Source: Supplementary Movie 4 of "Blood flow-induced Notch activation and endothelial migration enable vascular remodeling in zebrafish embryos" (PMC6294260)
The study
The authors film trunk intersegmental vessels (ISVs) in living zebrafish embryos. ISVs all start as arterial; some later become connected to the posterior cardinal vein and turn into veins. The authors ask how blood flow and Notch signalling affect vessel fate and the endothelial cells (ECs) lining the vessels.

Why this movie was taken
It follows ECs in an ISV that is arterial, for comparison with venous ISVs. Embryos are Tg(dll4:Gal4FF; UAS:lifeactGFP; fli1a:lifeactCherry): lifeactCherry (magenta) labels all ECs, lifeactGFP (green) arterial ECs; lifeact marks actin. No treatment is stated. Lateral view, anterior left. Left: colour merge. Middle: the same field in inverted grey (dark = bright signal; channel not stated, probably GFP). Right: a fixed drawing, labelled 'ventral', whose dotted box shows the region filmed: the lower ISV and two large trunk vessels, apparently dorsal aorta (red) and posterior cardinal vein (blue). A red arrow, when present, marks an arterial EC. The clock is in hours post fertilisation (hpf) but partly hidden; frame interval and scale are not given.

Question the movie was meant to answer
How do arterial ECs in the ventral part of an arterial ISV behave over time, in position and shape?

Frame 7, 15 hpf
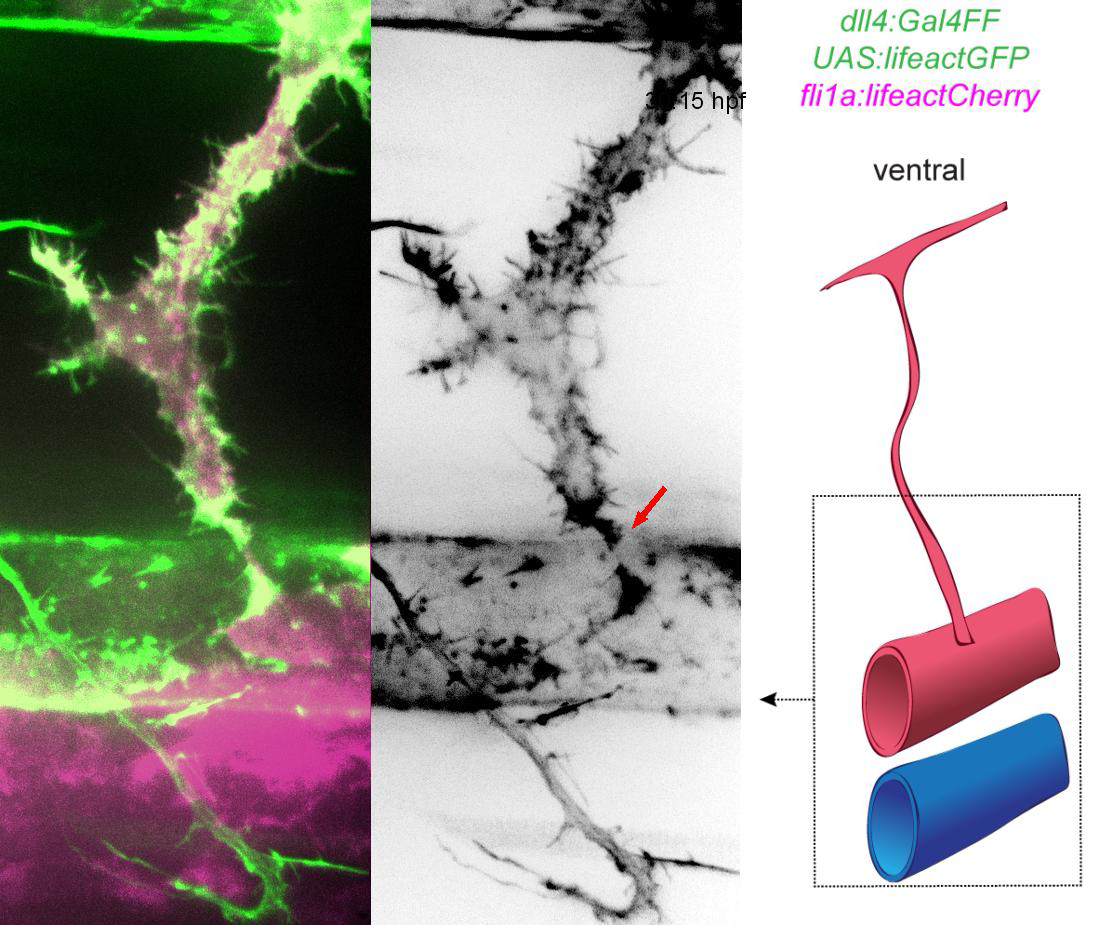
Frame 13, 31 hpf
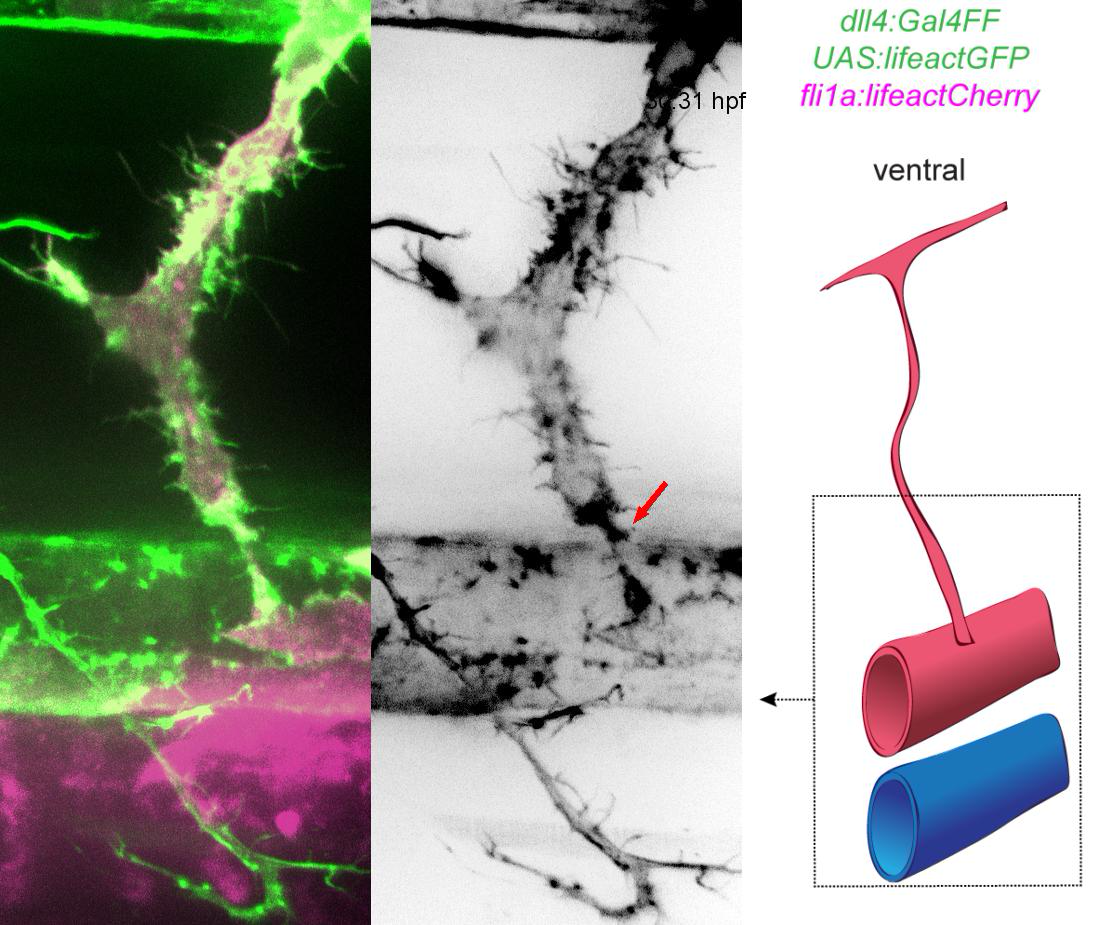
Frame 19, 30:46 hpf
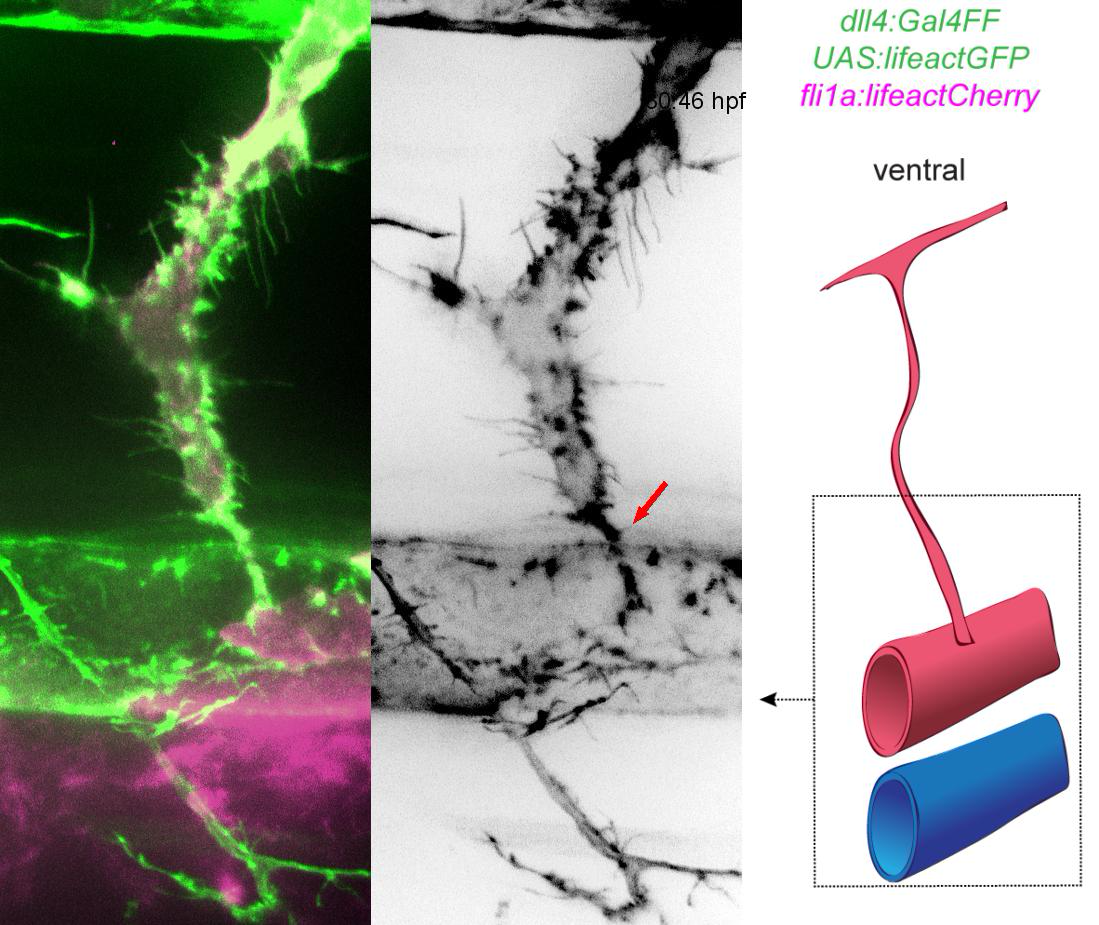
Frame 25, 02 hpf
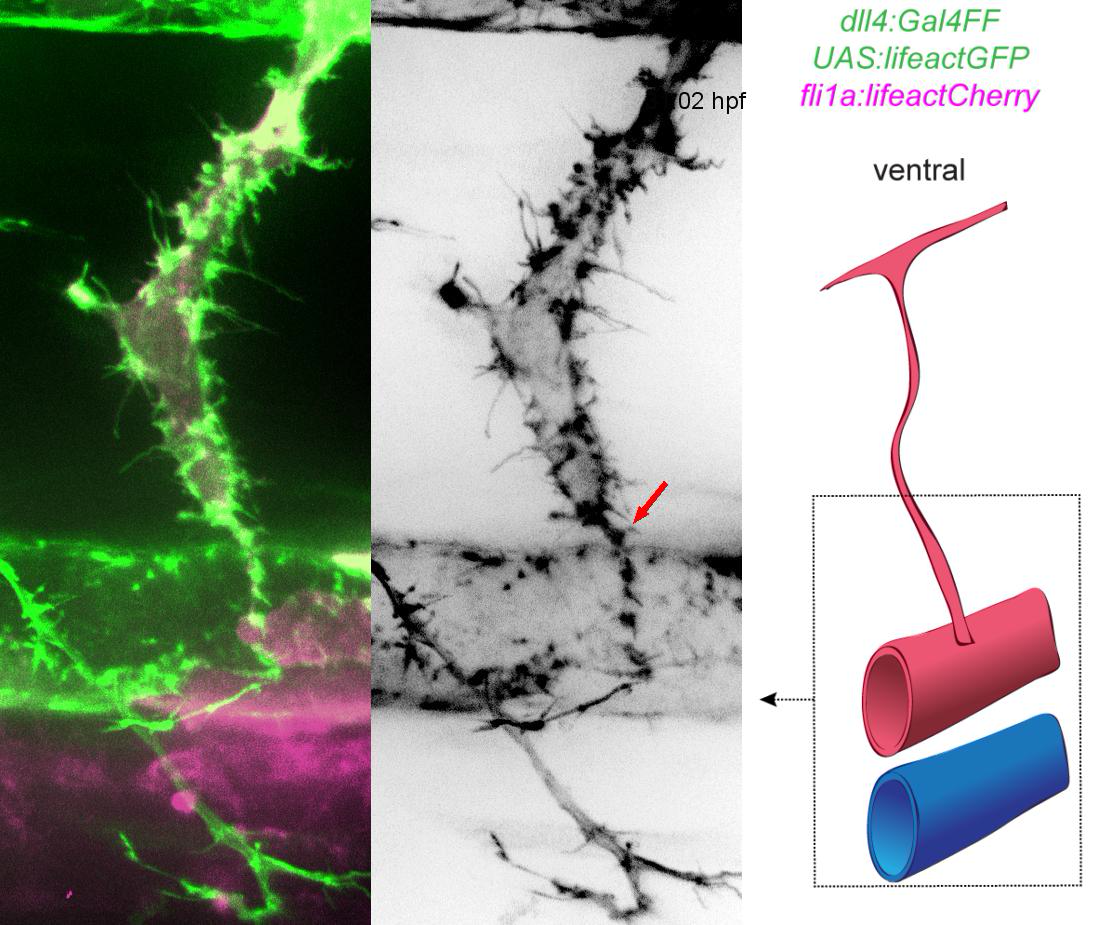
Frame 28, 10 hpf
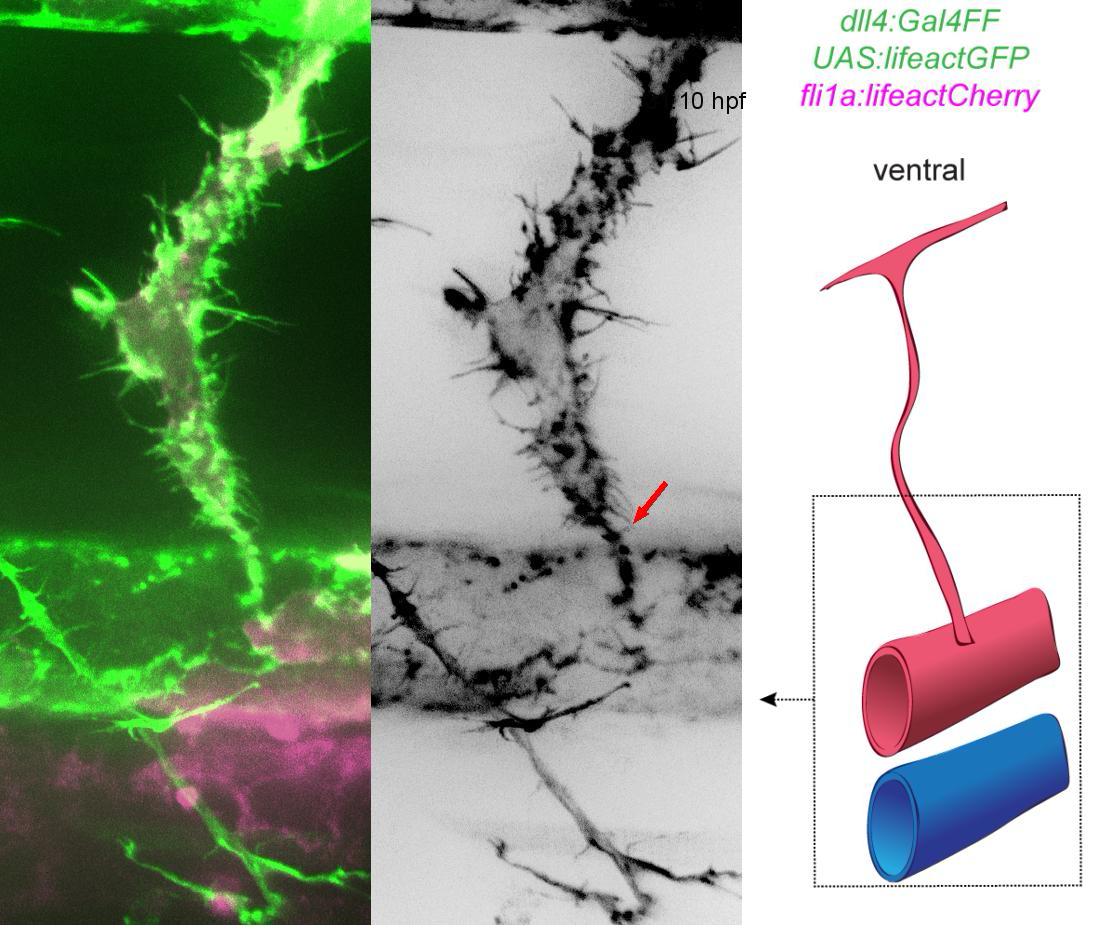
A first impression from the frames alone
GFP-poor patch meets the arterial foot, is edged by GFP-positive actin, then withdraws: possibly a failed venous-type encounter. Seen: the patch tip lies against the foot, a GFP-positive beaded chain forms around it near 31:02, and the tip then rounds up and moves back posteriorly while the foot stays. Known: secondary sprouts leave the cardinal vein at about this stage, and their connection to an ISV makes it venous. Inference: this could be a GFP-poor venous or lymphatic precursor that touches the ISV base without connecting, which would be one way for an ISV to stay arterial. A dimmer strip separates the patch from the vein, so a low-reporter aortic cell remains the likelier explanation. Cherry dims generally, so tip position is better evidence than brightness.

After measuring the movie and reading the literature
Aortic cell edge shifts beside artery base
In one film of one zebrafish embryo, the edge of a flat, brightly labelled patch beside the foot of an artery branch slides back about 3 micrometres but stays against the foot, which looks more like reshaping of the aorta's wall than like a vein sprout that failed to connect.

The identity of the patch could not be tested: there is no depth, junction marker or venous label for this movie. What follows rests on one patch and one episode in one movie.

The first reader saw a magenta patch behind the foot of an arterial intersegmental vessel touch it, gain a green actin edge and withdraw, and wondered whether a venous cell had failed to connect.

The patch and its movement are real. A Cherry-bright sheet lies on the lower, posterior part of the aorta against the foot. It is there from frame 1; its apparent arrival at frame 7 is a display-gain step. Its front slides back 22-26 pixels (about 3 um on an inferred scale) in frames 20-30, then stops. Image drift along that axis is under 1 pixel, and there is no jump at the second gain step.

Three parts of the description are overstated. GFP in the patch is about 25-37% below the anterior aorta up to frame 19 and about equal later, whereas Cherry differs two- to three-fold. The apex still meets the foot in the last frames. The green edging rises at frames 21-25, falls, and is stronger at frames 40-46, when the tip is not retreating.

Movies 9, 10 and 11 all show, by eye, flat, sharp-edged Cherry-bright patches in the aortic wall; Movie 10 also shows venous sprouts that are branched, carry filopodia and pass above the aortic roof. The patch resembles the former. Against this, neither of two wall borders measured in Movies 9 and 10 clearly shifted, far-wall GFP could show through a GFP-negative cell, and the patch runs off the field.

I favour an aortic wall cell whose border moved (about 70%, inferred). Junctional actin pulses with forward and backward junction movement are known in the zebrafish aorta at 2 dpf (PMC6119192). A venous or lymphatic precursor stands at about 15%, the ISV base cell at about 10% (the ratio argument against it, a check, is biased by pixel selection), and a display or focus effect at about 5%.

The venous idea would not be new either: the source paper shows sprouts that fail to join or detach (Fig. 5) and gives <10% transient anastomosis; PMC6737902 reports at least 77.5%; PMC8205915 shows failed contacts in mutants. Fig. 2c shows the patch without comment. What is left as new is one border shift beside one ISV base. Interest is low.

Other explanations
1. Failed venous or lymphatic encounter, about 15%. For: right stage; sprouts lie over the aorta in Movie 10; patch GFP is moderately lower early. Against: Movie 10 sprouts are branched, carry filopodia, rise from the PCV and pass above the aortic roof; this patch is flat, stays inside the aortic outline, shows no stalk from the vein in the field and does not separate from the foot. Depth and the part beyond the right edge are untested.
2. The patch is the aortic part of the ISV base cell, about 10%. For: stalk and patch are continuous in the Cherry mask in many frames. Against: GFP/Cherry 1.3-2.3 in stalk, 0.38-0.68 in patch; but stalk pixels were selected for bright GFP and partly saturated at f10 and f18.
3. Display or focus artefact, about 5%. For: gain steps and Cherry fading. Against: the shift is gradual over f20-30 with no step at f26, and x drift is <1 px. A slow focus change cannot be excluded.
4. The beaded GFP may belong partly to a neighbouring GFP-positive cell or a motor axon (the line also labels motor neurons); this bears only on the edging.

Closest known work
PMC6119192 (opened), nearest for my reading: in the 2 dpf zebrafish dorsal aorta, junctional F-actin pulses with forward and backward junction movement. Same: actin-rich moving border in the aortic wall. Differs, and all that is left as new: one border next to an ISV base at about 30 hpf, without a junction marker.
PMC6737902 (opened), nearest for the first reader's reading: at least 77.5% of future arterial ISVs (n=40) transiently connect to secondary sprouts, which then disconnect. Differs: lumenised, perfused shunts, not a flat patch.
PMC8205915 (opened): grb2b mutants in which PCV sprouts reach towards an arterial ISV and fail to form a stable connection. Differs: mutant.
PMC6294260 (source, opened): non-anastomosing and detaching venous sprouts.
PMC8085226 (opened): aortic wall shape change in haematopoietic emergence; general.
PMC11392406 (abstract only): aortic EC shape change at 48-72 hpf.

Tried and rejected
F7 as an onset: rejected, display-gain step. 'GFP-poor': reduced to moderately lower early and equal later; projection stops this from proving identity. GFP/Cherry ratio to assign the beaded chain to a cell: inconclusive, pixels were selected by GFP and patch Cherry lies beneath. First tip tracker failed (mask joined the vein strip); its row-limited replacement leaks at f7-10 and f13-15. Border tracking in Movie 10 (x 1133->1146 with an outlier at 1109, image drift about 5 px in x) and Movie 9 (998-1034, no trend): no clear shift, so these movies support only the look of wall patches, not their movement.

